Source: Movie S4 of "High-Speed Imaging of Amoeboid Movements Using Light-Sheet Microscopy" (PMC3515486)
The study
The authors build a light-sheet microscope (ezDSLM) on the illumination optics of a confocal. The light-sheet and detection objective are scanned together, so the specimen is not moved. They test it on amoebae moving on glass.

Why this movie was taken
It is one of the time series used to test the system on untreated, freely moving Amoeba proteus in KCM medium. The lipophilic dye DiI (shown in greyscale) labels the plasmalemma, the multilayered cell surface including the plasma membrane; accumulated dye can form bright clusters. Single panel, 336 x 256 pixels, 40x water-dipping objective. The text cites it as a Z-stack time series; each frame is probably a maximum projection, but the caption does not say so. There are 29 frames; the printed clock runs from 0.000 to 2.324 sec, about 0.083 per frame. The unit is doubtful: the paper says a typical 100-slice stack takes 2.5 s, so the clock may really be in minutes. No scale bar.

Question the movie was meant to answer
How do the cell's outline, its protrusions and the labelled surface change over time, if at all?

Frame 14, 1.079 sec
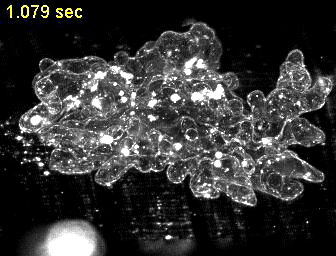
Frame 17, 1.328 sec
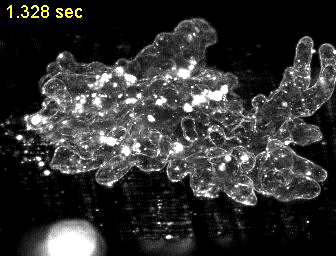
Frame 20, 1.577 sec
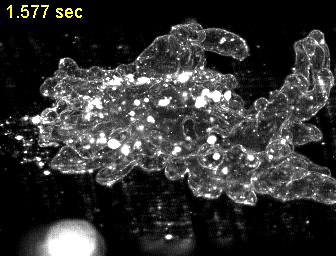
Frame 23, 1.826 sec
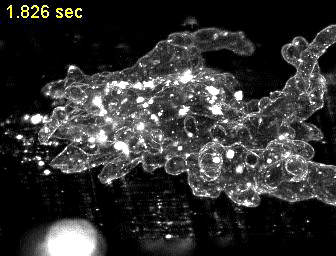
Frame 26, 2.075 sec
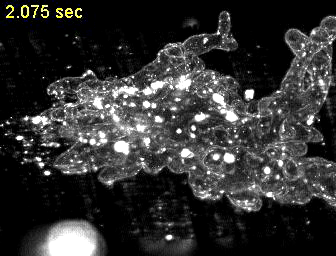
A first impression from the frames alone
The large surface aggregate is stretched, broken up, rotated and drawn to the neck of the forked arm. Seen: the group is compact until about frame 12, lengthens into a string (14-17), separates into beads (19-20), changes orientation (21-23), and its remnants sit at the arm's neck by frames 26-29. Inference: if it is stuck to the plasmalemma, as the side view and the shed piece suggest, it acts as a strain marker showing the surface being extended and sheared toward the growing arm. That would mean surface is drawn from the body and not only unfolded locally. The notes follow its position but not this deformation.

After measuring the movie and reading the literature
A dye clump on an amoeba tips and splits
On the back of one crawling amoeba a large dye clump lengthens somewhat, loses a piece, swings round and drifts to the base of a growing arm, but at the two times seen in 3D part of it stands off the cell surface, so its changing shape is not a reliable measure of membrane stretching.

Crawling Amoeba proteus carries bright clumps of dye on its back. The first reader saw the largest one lengthen, break into beads, turn and end at the base of a forked arm, and read this as the cell surface being stretched and sheared toward the arm. One clump in one cell is at issue, and the decisive test, 3D tracking over time, cannot be run from these files.

Most of the sequence is in the pixels. The clump is about 31 px long in frames 1-12, though never round, and reaches 37.6 px at frame 16 and 39.9 at frame 18. The longest value, at frame 17, is a passing blob that merges in projection. A bead separates at frame 20. The remainder swings from about 20 to 69 degrees in one frame and on to -14 degrees by frame 28. It travels from 57 to 23 px from a fixed point at the neck in frames 20-29; in frames 1-4 it had moved away, from 38 to 56 px. The glass hardly drifts.

The interpretation depends on the clump lying flat on the membrane. At both of the two times with 3D data it does not wholly do so. Movie S3 rotates this cell at frame 15, and the right end of the clump projects past the outline over dark background, about 25 degrees out of the image plane. Fig. S2 is the stack at about frame 20-21: the clump is on and just outside the membrane, and the departing bead is alone in the medium, roughly 20 µm above the outline in its slice (by eye). Lengths of such an object in projection mix tilt with real stretch.

Other measurements cut both ways. Against surface strain: while the arm rises in frames 12-20 the clump does not approach it (56 to 57 px); the free bead drifts right as fast as the remnant (3.83 and 3.85 px per frame); and surrounding texture seems to slow toward the neck, a weak, unvalidated result. For it: the first lengthening coincides with the arm's rise, and the remnant lengthens again, 26.3 to 35.1 px, in frames 22-29. Strain is therefore unproven, not excluded.

In Movie S5 another clump turns, lengthens, splits and partly leaves the cell with no growing arm seen beside it; the other three movies opened cannot test this.

Best explanation: a loose external clump, attached on one side, tips, sheds a piece and is carried into a crease. Seen: overhang and shedding. Untested: hinge, tether and cause of transport. Forward movement of surface markers in A. proteus is established, including with DiI dots (PMC9986612). The source paper notes traceable clusters but does not describe this one, though Fig. 3B shows it. Little is left as new.

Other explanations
1. Strain marker: surface extended and sheared toward the arm (about 15%). For: lengthening in frames 12-18 coincides with the rise of the arm tip (correlation of length with tip y -0.81, 7 frames, two trends, so weak); the remnant lengthens again, 26.3 to 35.1 px, while it nears the neck. Against: in frames 12-20, while the arm rises, the clump does not approach it (56 to 57 px); part of it is off the membrane; texture matching suggests motion slowing toward the neck (2.75 px/frame below the clump, 0.67 right of it, 0.29 at the neck), convergence rather than extension. That matching is weak: 4 of 8 steps matched below the clump, it is biased to zero by static background, was not validated with synthetic shifts, and the projection mixes surfaces.
2. Blobs at different depths inside the cell overlapping in projection (about 5% as the whole story). For: explains frame 17. Against: Fig. S2 places the clump on or outside the outline.
3. Rigid tilt only (about 5%). Against: a bead separates. Tilt may explain part of both length changes.
4. Fluid or towing moves everything, not the surface (about 5%). For: the free bead has the same x-velocity as the remnant. Against: vertical motions differ; the glass and the neck texture stay nearly still.
Drift, saturation and spliced frames are excluded as main causes.

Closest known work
Nearest, opened: PMC9986612 (Taniguchi et al. 2023). Same: DiI particles as surface markers on A. proteus in light-sheet; all membrane moves forward, the dorsal posterior slowest (0.97 against about 3 µm/s); it reviews bead and charcoal work and the folding/unfolding model, so surface carried from body to pseudopod is known. Differs: sagittal plane, small dots, no large clump that turns or sheds. Here the clump moves about 2.3 µm per frame in x, about 0.45 µm/s if a frame is 5 s.
PMC3515486 (source, opened): proposes clusters as landmarks.
PMC3770602 and PMC5636814 (abstracts only): surface label in Dictyostelium.
Five searches found no report of this deformation. Left as new: only the description of one clump tipping and shedding, which is incidental.

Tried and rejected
Frame 17 length (rejected, passing blob). The frames 21-29 mean as proof of no stretch (rejected: the clump has lost a bead and the remnant lengthens within those frames). Texture matching (low weight, no synthetic validation; no match on the arm in frames 9-17). Arm timing after about frame 21 (tip reaches the limit of the measured area). S5 tracking after frame 31 (tracker changed object). S2 and S6 (not testable).

